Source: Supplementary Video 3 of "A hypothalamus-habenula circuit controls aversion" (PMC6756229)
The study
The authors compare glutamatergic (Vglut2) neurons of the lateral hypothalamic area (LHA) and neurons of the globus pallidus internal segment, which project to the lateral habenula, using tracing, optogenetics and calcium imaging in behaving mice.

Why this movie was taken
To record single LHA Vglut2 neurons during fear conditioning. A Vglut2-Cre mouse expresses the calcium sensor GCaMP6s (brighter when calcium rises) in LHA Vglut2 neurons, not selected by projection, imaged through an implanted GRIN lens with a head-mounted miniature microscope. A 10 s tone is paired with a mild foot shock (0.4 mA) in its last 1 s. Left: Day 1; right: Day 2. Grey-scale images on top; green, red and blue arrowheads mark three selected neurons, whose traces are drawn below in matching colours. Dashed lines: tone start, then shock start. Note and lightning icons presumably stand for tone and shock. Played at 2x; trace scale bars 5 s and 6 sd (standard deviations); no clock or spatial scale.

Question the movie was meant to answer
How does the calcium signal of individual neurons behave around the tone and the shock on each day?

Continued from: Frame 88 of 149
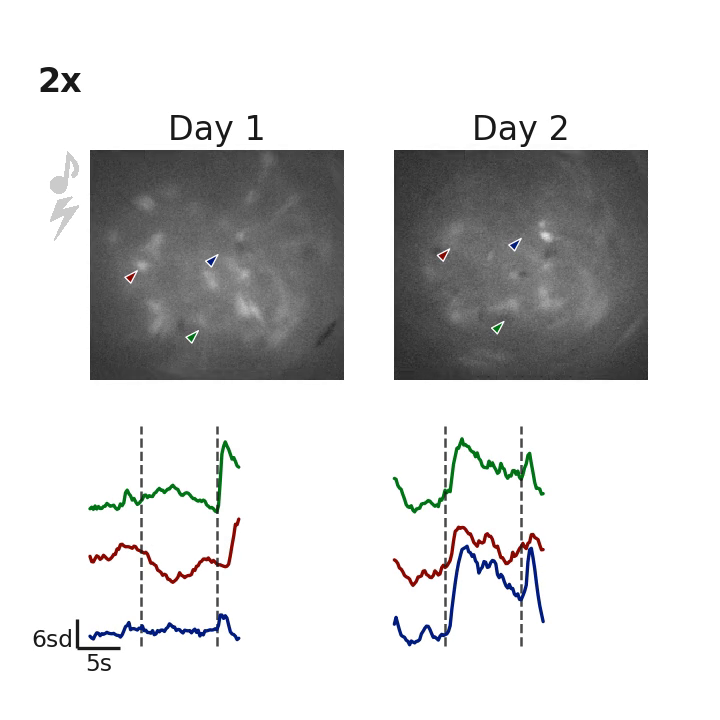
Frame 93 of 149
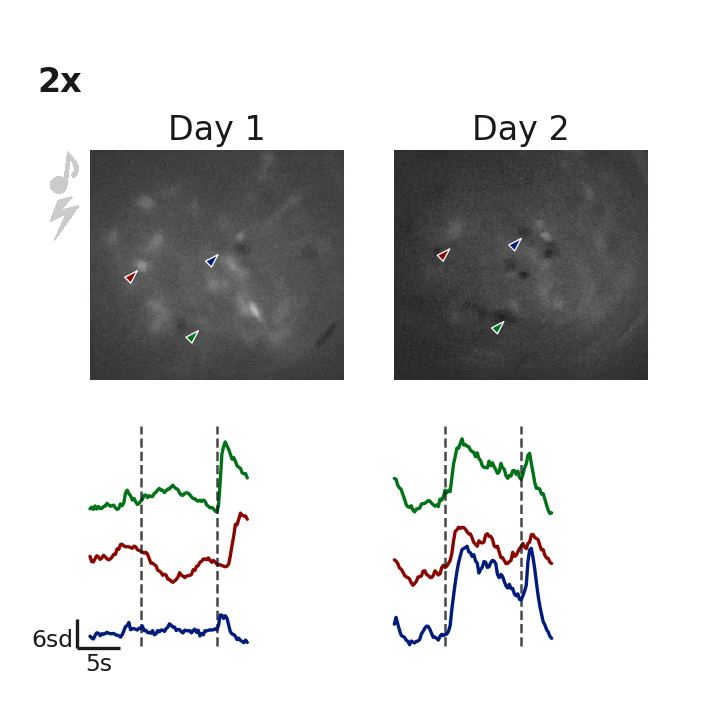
On Day 2 the LHA neurons return to baseline after the shock, while on Day 1 some neurons stay elevated about 3.5 s after shock onset. On Day 2 the blue- and red-marked neurons reach roughly their tone-onset levels. The green-marked one falls about 4 sd below its own, near its pre-tone low, as the band beside it turns dark. Firing has probably dropped back, letting calcium clear. The deepening dark patches could reflect reduced firing below the reference, but the whole field dims, so inhibition is not established.

On Day 1 the red-marked neuron peaks nearly 3 s after shock onset, about 10 sd above its pre-shock level, then slips about 1 sd. The green-marked one loses another 2-3 sd but keeps about 7, while the blue-marked drifts below its pre-shock level. As the glow fades, an elongated unmarked central neuron sharpens and another brightens near the blue-marked cell, suggesting that aftermath firing passes between cells. The dark edge streak has lost most of its contrast since the shock, so the focal plane may have shifted and helped reveal these cells.

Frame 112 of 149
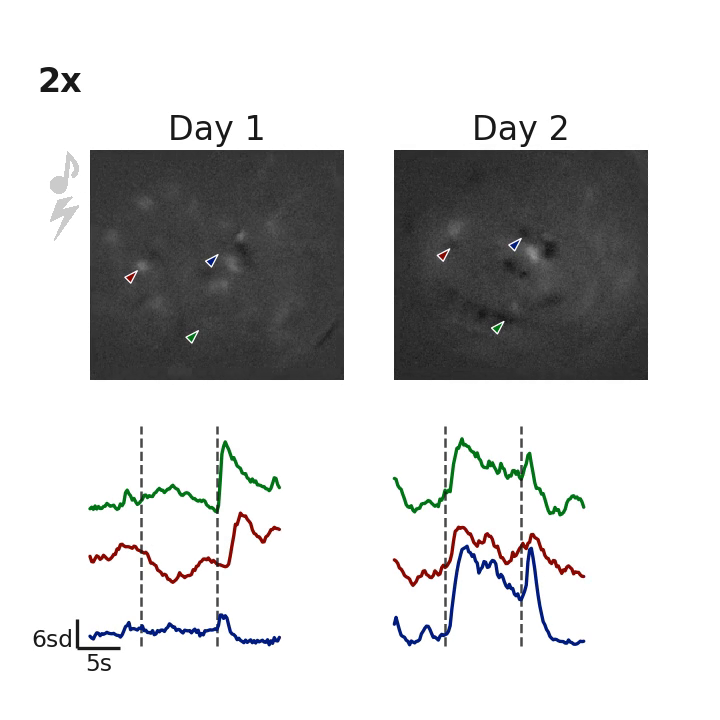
On Day 1 some LHA neurons keep firing in bouts after the shock, while on Day 2 the marked neurons stay near or below their tone-onset levels, now about 7 s after shock onset. On Day 1 the red-marked neuron falls to about 5 sd above its pre-shock level, then regains about 3 sd. The green-marked one sinks to about 5 sd, briefly rebounds by 2-3 sd, then slips. Decay alone cannot make these rises, so renewed firing is likely, perhaps driven by lingering arousal or movement. The field brightens slightly around the green rebound, so some shared light may contribute. The elongated central neuron fades, and the blue-marked one stays flat.

On Day 2 the blue-marked neuron stays quiet at its pre-tone low, and the red-marked sinks about 3 sd further. The green-marked rises only about 3 sd, then drops again. An unmarked neuron near the blue-marked one brightens steadily as the field stays dim, so activity has become sparse rather than absent.

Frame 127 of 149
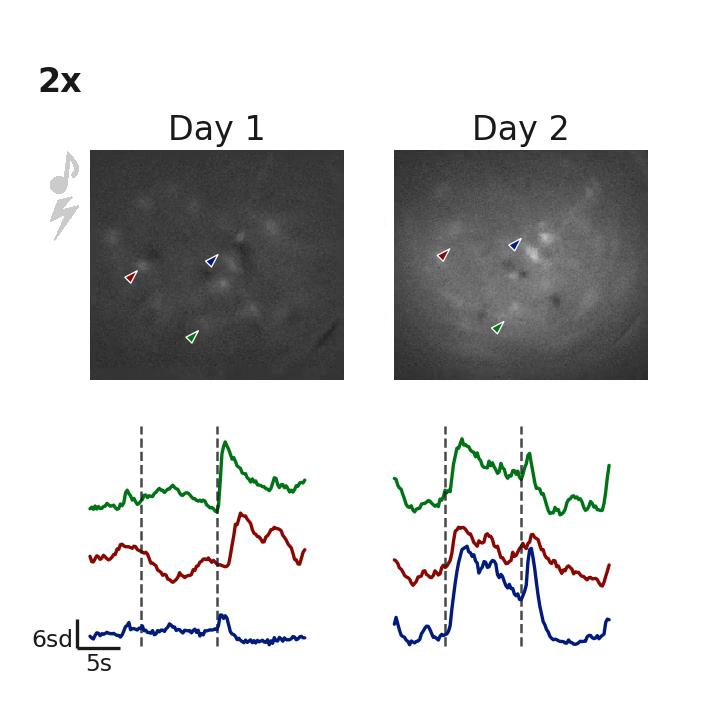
On Day 2 the LHA neurons burst together again about 10.5 s after shock onset, with no tone or shock present, so the quiet after the shock was only a pause. After the field reaches its dimmest, all three marked neurons turn up within about 1 s: the green-marked gains roughly 9 sd, and the red- and blue-marked about 4 each. The field glows and two unmarked neurons beside the blue-marked one sharpen as dark patches partly fill in. Shared input linked to movement or arousal, or remembered threat, could drive this, though motion or focus change may add to it.

Because such surges occur unprompted, a shared rise on one trial cannot by itself prove a tone response. Yet the blue-marked neuron's rise is about a fifth of its tone response, while the green-marked one's nearly matches its own, so the blue-marked cell looks more selective for the tone.

On Day 1 the red-marked neuron drops to its pre-shock level, then regains about 3 sd. The green-marked stays elevated, the blue-marked stays flat, and an unmarked neuron flares briefly.

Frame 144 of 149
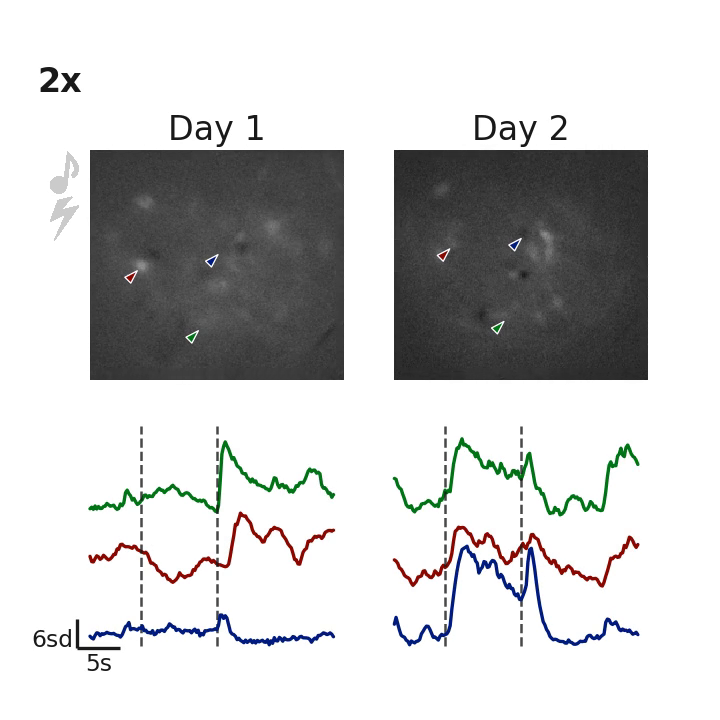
On Day 2 the unprompted burst grows into a bout of LHA activity about as large as the tone response in two marked neurons, then breaks up by about 13.5 s after shock onset. The green-marked neuron climbs about 13-14 sd from its trough and the red-marked about 10, bringing the green to within about 1 sd of its tone peak and the red to within 2-3. The blue-marked rises only about 4 sd and has already fallen back near its tone-onset level. This strengthens the case that the blue-marked neuron favours the stimuli, while the other two probably also follow arousal or movement.

The blue-marked neuron declines while the glow is near its strongest, and the other two stay high as it vanishes, so stray light does not simply set the traces. One dark patch becomes a bright spot in place, so it was probably a quieter neuron, not a vessel. A curved structure near the blue-marked cell also lights up late.

On Day 1 the red-marked neuron regains about 4 sd and its spot brightens, the green-marked rises briefly then falls about 5, and the blue-marked stays flat.

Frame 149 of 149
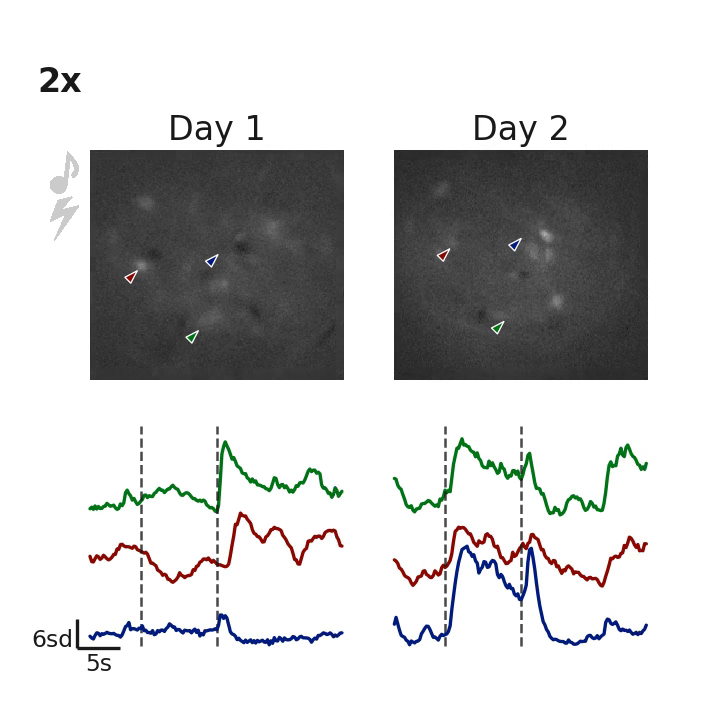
On Day 2 the LHA neurons leave their shared bout as separate active cells, and neither day has returned to rest by about 15 s after shock onset. The green- and red-marked neurons stop falling, holding about 6 and 4 sd above their tone-onset levels, so some firing probably continues. The blue-marked neuron turns up only about 2 sd, within its spontaneous range. An unmarked neuron near the green-marked one brightens steadily while the field stays dim. The curved structure I described near the blue-marked cell now resolves into separate spots, more likely neighbouring cell bodies.

On Day 1 the red-marked neuron falls about 3-4 sd and its spot dims, so another bout is ending, while the green-marked fluctuates and the blue-marked stays flat.

In these trials the marked neurons respond mainly to shock on Day 1, whereas on Day 2 all three rise with the tone and the blue-marked responds strongly to both stimuli. This fits learning, but one trial per day with large unprompted bouts cannot prove it.

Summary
LHA Vglut2 neurons release glutamate; in other work, their output to the lateral habenula carries foot-shock-driven excitation (PMC5606847). Firing admits calcium, which GCaMP6s reports with a slow decay. Before the tone, about 6 s into the clip, the neurons already fluctuate.

On Day 1 the tone evokes no shared rise in the marked neurons. The shock, 9 s after tone onset, triggers a population surge: the green-marked neuron gains about 14 sd within 1 s, the blue-marked about 3, and the red-marked about 10, its trace peaking nearly 3 s after shock onset. Red- and green-marked activity continues in bouts.

On Day 2 all three rise together within about 1 s of the tone and peak about 2-2.5 s in (blue about 19 sd, green 11, red 8), then fade unevenly. The shock adds about 10, 5 and 2 sd, and a shared glow that halves in about 1 s, as GCaMP6s decay allows. After a quiet period, an unprompted bout begins about 9.5 s after shock onset, probably from arousal or movement.

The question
In these trials, the marked neurons respond mainly to the shock on Day 1 and to both tone and shock on Day 2, with amplitude and timing differing between cells. Frames 35-61 show the Day 2 tone response beside the absence of a shared one on Day 1; frames 76-93 show the shock responses. The blue-marked neuron changes most, and its tone response precedes that trial's shock by several seconds.

The movie describes these single trials clearly but answers the wider question only partly. The paper's companion movie of habenula-projecting LHA neurons shows the same contrast: its three marked cells stay within 1 sd during the Day 1 tone and rise about 10-12 sd during the Day 2 tone, without a comparable late bout. In the lateral habenula itself, conditioning also adds responses to a shock-predicting cue (PMC5469615). The pattern fits learning, but the Day 2 bout in frames 127-149, startle motion or focus change, three selected cells and uncertain matching across days leave other explanations open.

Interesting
First, the red-marked neuron's Day 1 trace starts rising more than 1 s after shock onset, then shows repeated bouts. The cell's own brightness rises with the whole field at the shock and then fades more slowly than its surround, so the delay may be real late firing or an earlier response hidden by bright surroundings. The later bouts are clearer, because the cell brightens against a steadier field. Repeated trials with synchronized video, unpaired shocks and less diffuse labelling would test it.

Second, the Day 2 unprompted bout nearly matches the tone response in the green- and red-marked neurons but reaches only about a fifth of it in the blue-marked one. Some cells may follow arousal or movement while others favour the stimuli. I am moderately confident of the difference, less of its meaning. Regressing activity on locomotion, freezing and pupil size could separate these.

Third, the strongest marked shock responder switches from green to blue between days. Learning could redistribute responses, but changed focus, scaling, a raised Day 2 baseline or mismatched cells could mimic this; confidence is low. Verified cell tracking over many trials, with shock-alone and tone-alone controls, would test it.

